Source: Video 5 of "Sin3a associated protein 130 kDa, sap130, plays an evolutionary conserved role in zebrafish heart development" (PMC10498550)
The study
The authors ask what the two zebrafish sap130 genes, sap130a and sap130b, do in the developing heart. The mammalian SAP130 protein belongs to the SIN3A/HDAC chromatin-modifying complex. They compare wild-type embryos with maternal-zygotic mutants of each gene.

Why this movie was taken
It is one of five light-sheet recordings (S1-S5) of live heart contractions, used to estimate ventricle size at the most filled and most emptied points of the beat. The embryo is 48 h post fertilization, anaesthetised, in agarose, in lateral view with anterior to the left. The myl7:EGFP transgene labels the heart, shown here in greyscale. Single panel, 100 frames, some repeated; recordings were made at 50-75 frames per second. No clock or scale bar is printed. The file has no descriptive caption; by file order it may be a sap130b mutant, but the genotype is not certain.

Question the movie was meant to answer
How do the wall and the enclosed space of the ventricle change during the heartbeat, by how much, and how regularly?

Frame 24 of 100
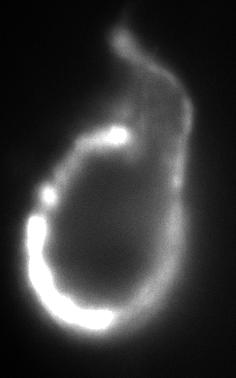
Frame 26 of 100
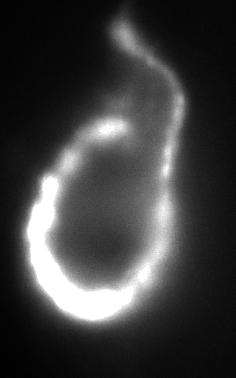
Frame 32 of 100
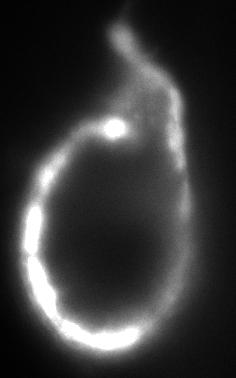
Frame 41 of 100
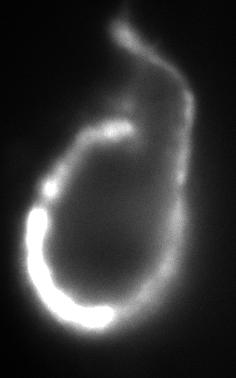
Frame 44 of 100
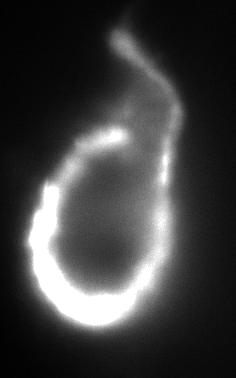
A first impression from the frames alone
The whole heart seems to bob along its long axis about every five frames, out of step with the beat. In the sheets the lip sits nearest the neck side around frames 20, 26, 30-32, 36, 41, 46, 51, 56, 61 and 66. It sits farther away around frames 22-24, 28, 38, 44, 48-49, 54, 58-60 and 64. The lower-corner beads also ride up at frame 36 relative to 34 and 38, and at 52 relative to 54. The lower wall rises at 26, dips at 28 and rises again by 30. The shift is only a few percent of chamber length, but it recurs about three and a half times per beat. Atrium and ventricle should share one rhythm, so an atrial tug cannot easily explain it. It would account for several oddities in the notes: the shift away from the neck at frames 20-22, the dip before the final rise, the varying lip-first order, and the whole-chamber shift at frames 36 and 51. At 50-75 frames per second it corresponds to roughly 10-15 cycles per second. My inference is mechanical vibration of the stage or agarose, or a frame-timing fault; embryo tremor is less likely under anaesthesia. It matters because it adds error to wall motion and to any length read against a fixed point.

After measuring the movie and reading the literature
Heart recording shakes stiffly, unrelated to the heartbeat
For about one second of this recording the whole embryonic heart shakes stiffly up and down about every five frames, out of step with the heartbeat, most likely because the gel or stage holding the embryo was vibrating.

The cause cannot be tested directly: no bead or fixed landmark is in view. The motion itself is clear.

The first reader noticed the whole heart bobbing about every five frames. I tracked the stalk tip, lip and lower outer wall in all 100 frames. With the beat removed, tip and lip oscillate together every 5.12 frames by about 4 px; the lower wall moves with them by the same amount, though its own spectral peak is broader. The lip-to-lower-wall distance changes only 1.0 px at that period. So 3 of 3 landmarks show stiff displacement, not deformation, along one axis.

It is a bout. Frames 1-15 are nearly quiet, shaking begins near 16-18 and is largely gone by 70, with the period stable at 5.08-5.16. At 50-75 frames per second that is about 10-15 Hz for about a second. It is not a harmonic of the 17.4-frame beat, which continues unchanged.

A camera-clock fault is unlikely: brightness has almost no component at that period, no adjacent frames are identical, and beat intervals are steady.

Of 4 companion movies, 1 shows similar motion. Video4 has an early bout that dies away and a late one that grows, at about 4.4-4.5 frames. Videos 1-3 show none of this size, though injected 1.5-3 px shakes were detected there.

I first favoured ringing after one jolt. A further test weakens this: here the amplitude holds and then drops, so an exponential fits worse than a linear or half-Gaussian envelope, and Video4's late bout grows. Vibration of the mount remains most likely, about 80%; single-jolt ringing is about 45%. The embryo sat in agarose extruded from a syringe on a motorised manipulator, and a zebrafish light-sheet study waits for its agar cylinder to stop vibrating (PMC3620503). An embryo twitch is not excluded.

The source paper does not mention it in the passages, Fig. 5 and Fig. S5 that I checked.

Lip-to-wall length within a frame is nearly unaffected; effects on area and diameter were not measured. Position against the image frame is wrong by up to 5-6 px, about 1.5 um, which accounts for the mid-beat dips and varying lip timing (inference). Subtracting tip motion cuts residual SD in frames 16-70 from 3.2 to 1.3 px (lip) and 3.6 to 2.1 (lower edge). A real observation, correctly read as probably mechanical, and an ordinary artefact.

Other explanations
1. Embryo twitch or tremor (about 15%). For: abrupt onset here, nothing non-cardiac in view, anaesthesia not verifiable, and the envelope is not cleanly passive. Against: one stable period over about ten cycles on one axis looks like resonance. A twitch as trigger is not excluded.
2. Frame-timing fault (about 1%). Against: brightness shows almost no component at the shake period, no adjacent frames are identical, beat intervals are steady.
3. Atrial tug, recoil or beat harmonic (about 3%). Against, in this movie: 17.43/5.14 = 3.39 cycles per beat, and the shaking stops while the beat continues. For: Video4's late period, 4.36, lies near its 4th harmonic, 4.30, although four harmonics had been removed.
4. Steady pump, fan or camera vibration (about 1%). Against: it comes and goes. An intermittent external drive is counted under mechanical vibration.
5. Tracking or saturation artefact. Rejected: the unsaturated stalk tip shows it as strongly as the other landmarks, and injected shakes are recovered.

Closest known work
PMC3620503 (passages opened), nearest: SPIM of zebrafish larvae; the camera waits 10 ms after each vertical step so that the agar cylinder comes to rest and vibration does not blur images, and XY drift of a few microns is registered out. Same: agar-cylinder vibration recognised. Differs: larval brain, no vibration trace. Left as new: only that two of this paper's five movies carry bouts lasting many frames; no new biology.
PMC6858381 (passages opened): gated light-sheet imaging of zebrafish heart corrects slow uniform xy drift and uses FEP tubes to limit it. Differs: slow drift, not 10-15 Hz shaking.
PMC4929743 (passages opened): OpenSPIM with agarose pushed out of a capillary, or FEP tubes; drift discussed, vibration not in the passages returned.
PMC6368588, PMC4263077, PMC2291041 (searched within): nothing relevant.

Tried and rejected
Against my reading: (a) a simple exponential ring-down is not the best envelope here; (b) Video4's late bout grows instead of decaying, near a beat harmonic (both); (c) for the lower edge, regression on tip motion leaves SD 2.22 px versus 2.15 for the best circular shift, so that test is not decisive (lip: 1.16 versus 1.51); (d) the lower edge's own peak is 5.48, not 5.12; (e) Video4's brightness follows a fixed beat less well (R2 0.946 even after phase warping), so its residuals are less clean; (f) injected shakes were under-recovered in Videos 1 and 3.
Rejected: timing fault, beat harmonic in this movie, tracking or saturation. The first cross-movie script returned nothing and was rewritten. Not runnable: bead or fixed-landmark comparison, camera timestamps.

